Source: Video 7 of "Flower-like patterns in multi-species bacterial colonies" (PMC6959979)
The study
The authors inoculate mixtures of Acinetobacter baylyi, which moves on soft surfaces by twitching, and an Escherichia coli strain that is almost non-motile on agar. They image the colonies over time and use mathematical models to study how the two species affect colony development.

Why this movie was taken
It shows the image-analysis step applied to the colony of Video 1, a mixture of T6SS+ A. baylyi (able to kill E. coli on contact) and E. coli at an initial density ratio of 1:10, on 10 mL LB agar (0.5% agar) at 37 °C. Single panel: bright-field images from a custom 'milliscope', viewing the whole colony, segmented by an active contour method. The white line appears to be the segmented colony boundary; the '1' in the colony is probably an object label (not explained in the paper). The authors use local bright-field brightness as a proxy for E. coli concentration. No clock or scale bar is printed; frame interval and scale are not stated.

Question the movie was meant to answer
Where is the colony boundary at each time, and how do its position and shape, and the brightness inside it, change over time?

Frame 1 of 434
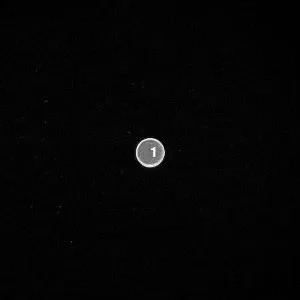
Two species share this colony and spread in different ways. *A. baylyi* extends type IV pili, attaches them to the surface and retracts them, so its cells twitch outward over the soft 0.5% agar. *E. coli* hardly moves here, so it spreads mainly as growing and dividing cells push one another, or are pushed by their neighbours. On contact, *A. baylyi* can also fire its type VI secretion system, a contractile needle that injects toxic effectors and lyses *E. coli*. *E. coli* starts tenfold more abundant, so the outcome should depend on whether it is killed before it accumulates enough to slow the twitching cells at the front. The experiment asks how that contest sets the colony's expansion and shape, with brightness standing in for local *E. coli* concentration.

At this point the colony is a compact, nearly perfect disc, probably still close to the footprint of the inoculation drop, and neither species has produced a visible protrusion. Its fairly even interior suggests that the two species are well mixed at this scale, though individual cells cannot be resolved and killing cannot be seen. The bright rim coincides with the drawn outline, so it cannot be taken as *E. coli* piled up at the edge.

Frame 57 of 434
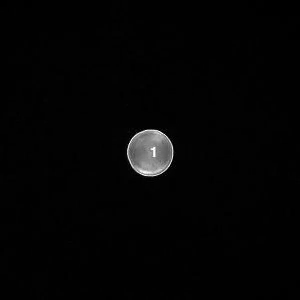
The colony has passed through a lag in spreading and is now expanding at its edge. Its diameter barely changes over about the first 20 frames, then climbs at a steadier rate, reaching about 1.6 times its starting width and 2.5 times its area. The cells are probably already growing during that lag: in the unsegmented recording of this colony the disc brightens by about half over those frames while hardly widening, a rise that the brightness scaling of this version hides. Density at the margin probably had to build up before twitching *A. baylyi* could carry the front outward, taking *E. coli* along. Growth pressure alone could also enlarge the disc, and these frames cannot separate the two.

The front advances almost equally in all directions and the colony stays nearly round, so no sector yet lags enough to bend it. The interior has become uneven, with brighter areas toward two opposite edges and a bright band now distinct from the drawn outline. *E. coli* may be accumulating there, but light scattered by the sloping colony surface could look similar. Killing by the type VI system remains invisible at this scale.

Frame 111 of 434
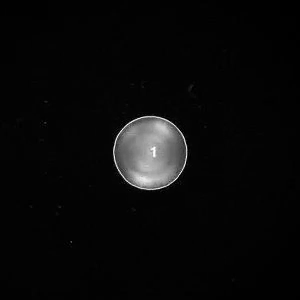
The colony has settled into steady expansion: its diameter grows by a nearly constant amount per frame, reaching about 1.6 times its width at frame 57, or roughly 2.6 times the area. If the whole population were dividing freely and pushing outward, the front should accelerate. A constant pace suggests that an active band of cells near the edge sets the speed, probably *A. baylyi* twitching outward and carrying *E. coli* along, although growth confined to the margin could give the same result.

The front remains almost circular, so any *E. coli* at the edge is not yet slowing one sector more than another. The margin now looks dimmer than the bright zones behind it, as expected if the leading cells form a thinner layer or one poorer in *E. coli*. The two brightest zones keep the same orientation as the colony grows, which favours directional lighting on its sloping surface over local *E. coli* enrichment.

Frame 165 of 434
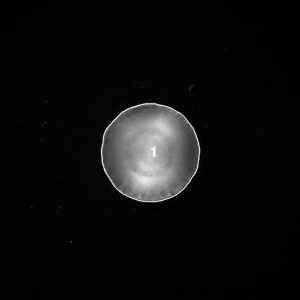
The twitching front is now leaving the bright interior behind, and its circular symmetry is beginning to break. The colony widens by about a third, gaining roughly an eighth less per frame than over the previous interval, so expansion as a whole has begun to slow slightly. The bright patches stay almost in place while the edge moves on. This weakens my earlier reading of light on the sloping rim, which should travel outward with the edge. Dense, non-motile cells, probably rich in *E. coli*, could instead be stranded there, although a fixed lighting pattern would also stay put.

From about frame 138 the margin develops shallow flats and bulges, and short radial streaks of brighter and darker material appear behind one side of the front. Such streaks would arise if *E. coli* survives in clusters that are carried outward and locally slow *A. baylyi*, while clearer sectors advance. The lag is still slight, and some of the angularity may come from the contour fit. The overall slowing affects the whole rim, so these slight flats cannot account for it; nutrients or drying agar may contribute. Killing cannot be seen directly.

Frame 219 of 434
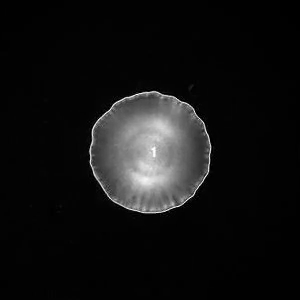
The front is now losing its circular symmetry all the way round, as shallow lobes separated by small notches develop. The colony widens by a little under a quarter, again gaining roughly a tenth less per frame than over the previous interval, so expansion as a whole keeps slowing. Several notches, clearest on the upper left, keep their angular position and deepen as the edge advances. This makes them persistent features of the front and weakens my concern that the angularity was mainly contour-fit error.

Behind the lower margin, the radial streaks lengthen outward, and small bright spots now sit just inside much of the rim. Surviving *E. coli* clusters are probably being carried along, growing there and leaving trails of cells. Because they barely move themselves, they would load down nearby twitching *A. baylyi*, while sectors with fewer *E. coli* pull ahead. The notches gain about nine-tenths of their neighbouring lobes' distance, so this load, if that is what holds them back, is still light. Uneven *A. baylyi* density or agar wetness could also start such lobes. The bright central patches stay in place, consistent with stranded cells.

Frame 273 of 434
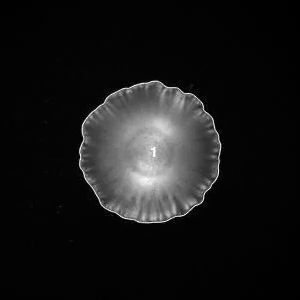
The front is turning into a ring of lobes, and its shape now matches the pattern of bright material behind it. Spots that sat just inside the rim have lengthened into short radial streaks around most of the circumference, and several of the brightest, on the upper right and left, end at deepening notches. This strengthens the idea that surviving *E. coli* clusters ride with the front, grow there and locally burden the twitching *A. baylyi*, while sectors with less *E. coli* bulge ahead. A lagging notch may then collect still more *E. coli*, reinforcing itself, though brightness alone cannot show which came first.

The match is incomplete: the lower sector has the longest streaks but only shallow indentations, and it advances about as far as other sides. Closely spaced clusters may slow it evenly, or lighting may exaggerate contrast there. The colony widens by about 16%, once more gaining roughly a tenth less per frame than over the previous interval, and the notches fall further behind than the lobes. The central patches remain in place.

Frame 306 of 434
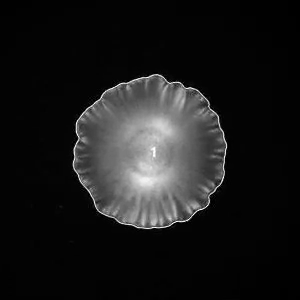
The lobes are now sharpening because the notches advance more slowly than the sectors beside them. The top lobe gains roughly 40% more radial distance than the notch just to its right, and the deep left notch also falls behind the lobe above it. A bright spot at the tip of this left notch becomes larger and brighter, as expected if *E. coli* survives and multiplies there while loading down nearby twitching *A. baylyi*. *A. baylyi* has therefore probably not cleared *E. coli* by type VI killing at these sites, although brightness cannot tell live from dead cells.

The lower streaks keep their inner ends in place while their outer ends follow the rim. This favours trails laid down by a moving front over material still flowing outward behind it.

The colony widens by about 8%, a few percent less per frame than over the previous interval, so the gradual slowing is levelling off. The notches delay the front locally without stalling the whole colony.

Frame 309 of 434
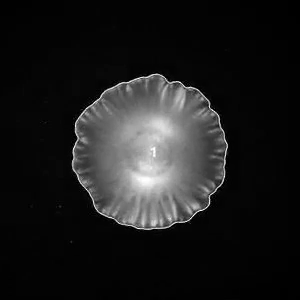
The colony keeps expanding as before, and nothing new happens over this step, which is about five minutes in the timed recording of the same colony. It widens by only about 1%, in line with the earlier pace per frame, so the twitching *A. baylyi* front is probably still being driven by the same marginal band of cells.

Every lobe and notch keeps its place around the rim, and the bright streaks still point at the same stretches of front. That persistence is expected if surviving *E. coli* clusters move along with the edge as local loads, although the advance is too small to tell whether the notches fell further behind.

The whole colony brightens at once by about 7%, from centre to rim, and the bare agar around it brightens too. *E. coli* growth could not raise every region by the same factor in five minutes or light up agar without cells, so this is a change in illumination and says nothing about cell density.

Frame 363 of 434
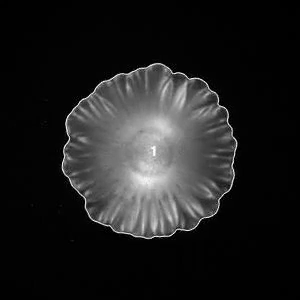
The front nearly keeps its pace, widening the colony by about 12%, but it is now leaving some of its brightest clusters behind. The bright spot behind the deep left notch holds its position while the notch moves well beyond it, and a spot behind the upper margin does the same. This corrects my picture of whole *E. coli* clusters riding with the edge: dense patches stay where they formed, and only cells near the rim are probably carried on, drawing each patch into a radial streak.

The notches now differ. The one on the lower left advances by only about two-thirds of its neighbouring lobes' distance and becomes the deepest. The left notch and most of those on the lower right gain roughly four-fifths to nine-tenths, whereas the one beside the top lobe almost fully keeps up. *A. baylyi* may recover speed where the *E. coli* load at the edge falls, by dilution or killing, which brightness cannot separate. Some streaks converge outward toward notches, perhaps because spreading lobes squeeze *E. coli* between them.

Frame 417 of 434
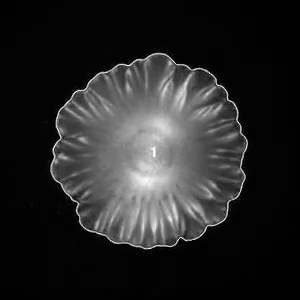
The front now advances as broad, dim lobes separated by narrow boundaries that probably hold surviving *E. coli*. The colony widens by about 12%, still at a steady pace. At the upper right, the streaks' wide, bright inner parts stay in place while their outer ends draw into thin lines that reach the notches. Neighbouring lobes, probably dominated by twitching *A. baylyi*, would spread sideways as well as outward and squeeze slow *E. coli* between them; killing along these boundaries could also narrow the lines.

The notches impose only a modest delay. The lower-left one gains about three-quarters to four-fifths of its neighbours' distance, and the lower-right ones lag slightly, one narrowing to a cleft as the lobes bulge around it. The notch beside the top lobe again keeps up.

On the left, a second bright spot, at the rim in frame 363, brightens and is then left behind. This supports clusters growing at the edge, then stranding as the front moves on.

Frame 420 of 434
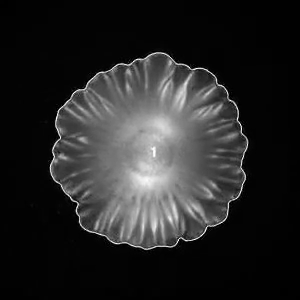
The colony continues its slow, steady expansion, and nothing new happens over these three frames. It widens by somewhat less than 1%, about what the earlier pace predicts, so the front shows no sign of stalling even late in the movie. The marginal cells, probably twitching *A. baylyi*, are therefore still active, and neither nutrient depletion nor the *E. coli* load has visibly stopped them.

Every lobe and notch persists. Behind the left margin, the two bright clusters hold their positions and brightness while the lobes beside them creep outward. That fits dense *E. coli* patches stranded in place, although so small an advance adds little to the earlier evidence. The thin streaks still run to the same notches, so the boundaries between lobes have neither closed nor been visibly cleared. Any killing or growth there is too slow to show over this interval, or the two roughly balance.

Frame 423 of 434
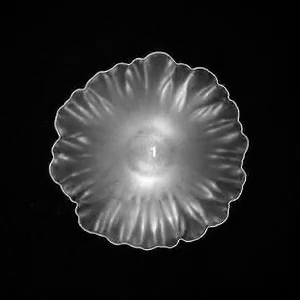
The front keeps creeping outward at its usual pace, and the balance between the two species does not visibly change over this step of about five minutes. The colony widens by a little under 1%, so cells at the margin, probably twitching *A. baylyi*, remain active. The streaks that probably hold surviving *E. coli* keep their positions and still run to the same notches, so no boundary between lobes has been lost or cleared.

The lower-right cleft becomes slightly shallower, its tip advancing about as far as the lobes beside it or a little more. *A. baylyi* could be filling in the gap as the two lobes meet, but a step this small could equally come from the contour fit.

The whole colony brightens together by about 5%, as it did at frame 309. So uniform and quick a step is a change in illumination rather than *E. coli* growth, which limits how far brightness at different times can be compared as concentration.

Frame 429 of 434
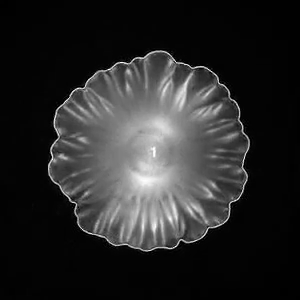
The colony is still widening at its established slow pace, by about 1% across these six frames, with no sign that the front is running out of drive. Cells near the margin, probably twitching *A. baylyi* fed by growth there, are still moving into fresh agar.

The rim gains its narrow strip of new ground on every side, while the bright streaks and the two left-hand clusters stay where they were. This is consistent with dense, slow *E. coli* remaining behind the front, but it does not show whether those cells are still dividing or being killed. No lobe merges or splits. The left notch appears to gain less than its neighbouring lobes, whereas the lower-right cleft roughly keeps pace, so its slight shallowing earlier has not become a clear closure. These differences are close to the precision of the fitted boundary.

Most of the interior dims together by about 2–3%, undoing part of the earlier brightening, as expected from fluctuating illumination rather than from cells being lost.

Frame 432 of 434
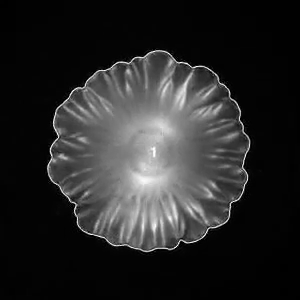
The colony is still expanding as the movie nears its end, but nothing new happens over these three frames. It widens by roughly 0.6%, as the established pace predicts, so the marginal cells, probably twitching *A. baylyi*, are still reaching fresh agar, with neither nutrients nor *E. coli* load visibly stopping them.

Every lobe, notch and streak persists. In the lower sector the streaks hold their shape and position and fade just short of the rim, leaving a dim outermost strip. That fits a leading edge that is thin or poor in *E. coli*, with denser, slow *E. coli* left behind it. Any further growth or type VI killing along the streaks is too slow to show here, or the two balance. The left lobe gains slightly more than its neighbours, but by too little to separate from error in the fitted boundary.

Most of the interior dims together by another 3%, back to about its level at frame 420. The brightening since then was therefore a passing change in illumination, not growth.

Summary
The colony spreads as a shared front. Twitching *A. baylyi* probably carries it outward, while *E. coli* that escapes type VI killing grows, burdens nearby *A. baylyi* and is left behind. After a lag of about 20 frames, the colony expands from a compact disc to about seven times its starting diameter, roughly fifty times its area, by frame 432.

The front stays almost circular until frames 138–165, when shallow flats and short radial streaks appear. From frame 219 to 309, lobes form between notches, and many of the brightest streaks end at notches. After about frame 309, dense clusters are stranded while their outer parts thin into lines running toward the rim.

Diameter gain per frame falls by about a third from its early value, mostly by frame 273, then holds nearly steady. The slowing begins before the lobes are distinct, so notches alone cannot explain it. The overall *E. coli* load may contribute, but so may nutrient depletion or drying agar.

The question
The movie answers the boundary question clearly, in relative units. The outline follows a smooth disc through frame 165, a scalloped front by frame 309, and rounded lobes with persistent notches by frames 420–432. Fine changes in the clefts approach the accuracy of the fit. Matching this movie to the clock on Video 1 gives one image every five minutes, each held for three frames, and a span of about 3.3 to 15.3 hours. Flats appear near 7–8 hours and lobes form from about 9 to 12 hours. Without a scale bar, no speed in length per time can be given.

The brightness question is partly answered. Radial streaks lengthen behind the rim and stay put, consistent with stranded *E. coli*, and around the rim brighter stretches tend to lie behind notches. In Video 6 a spot of *E. coli* alone is much brighter than *A. baylyi* alone, which supports the proxy. However, the whole colony steps up by about 7% at frame 309 and 5% at frame 423 as the illumination changes, and the earliest frames are rescaled. The central patches dim more than their surroundings when the lighting changes later in Video 1, so they are at least partly a lighting pattern. The outline also covers the edge. Brightness therefore cannot establish absolute concentration or whether cells are alive.

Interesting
1. The streaks' fixed inner ends lie near where the front stood around frames 140–200 in the lower and upper-right sectors, and around frames 215–245 elsewhere. They may record where surviving *E. coli* first became separated from *A. baylyi*, at different times in different sectors. I am fairly confident of the position, less of the cause. Fluorescently labelled species, followed at different starting ratios, would show whether the streaks begin at surviving *E. coli* clusters.

2. Notches persist without stalling the colony, and some regain nearly their neighbours' pace, while the one on the lower left keeps falling behind. The load at a notch may be limited by dilution, killing or squeezing between lobes. Confidence is moderate. Comparing T6SS+ with T6SS− *A. baylyi*, alongside a dead-cell stain, would separate killing from the mechanical explanations.

3. The lower sector has dense streaks but only shallow notches, so the number of *E. coli* clusters may matter less than how close they sit to the rim or how evenly they are spaced. Confidence is low because lighting could exaggerate these streaks. Rotating the plate and mapping labelled *E. coli* at the rim against local front speed would test this.

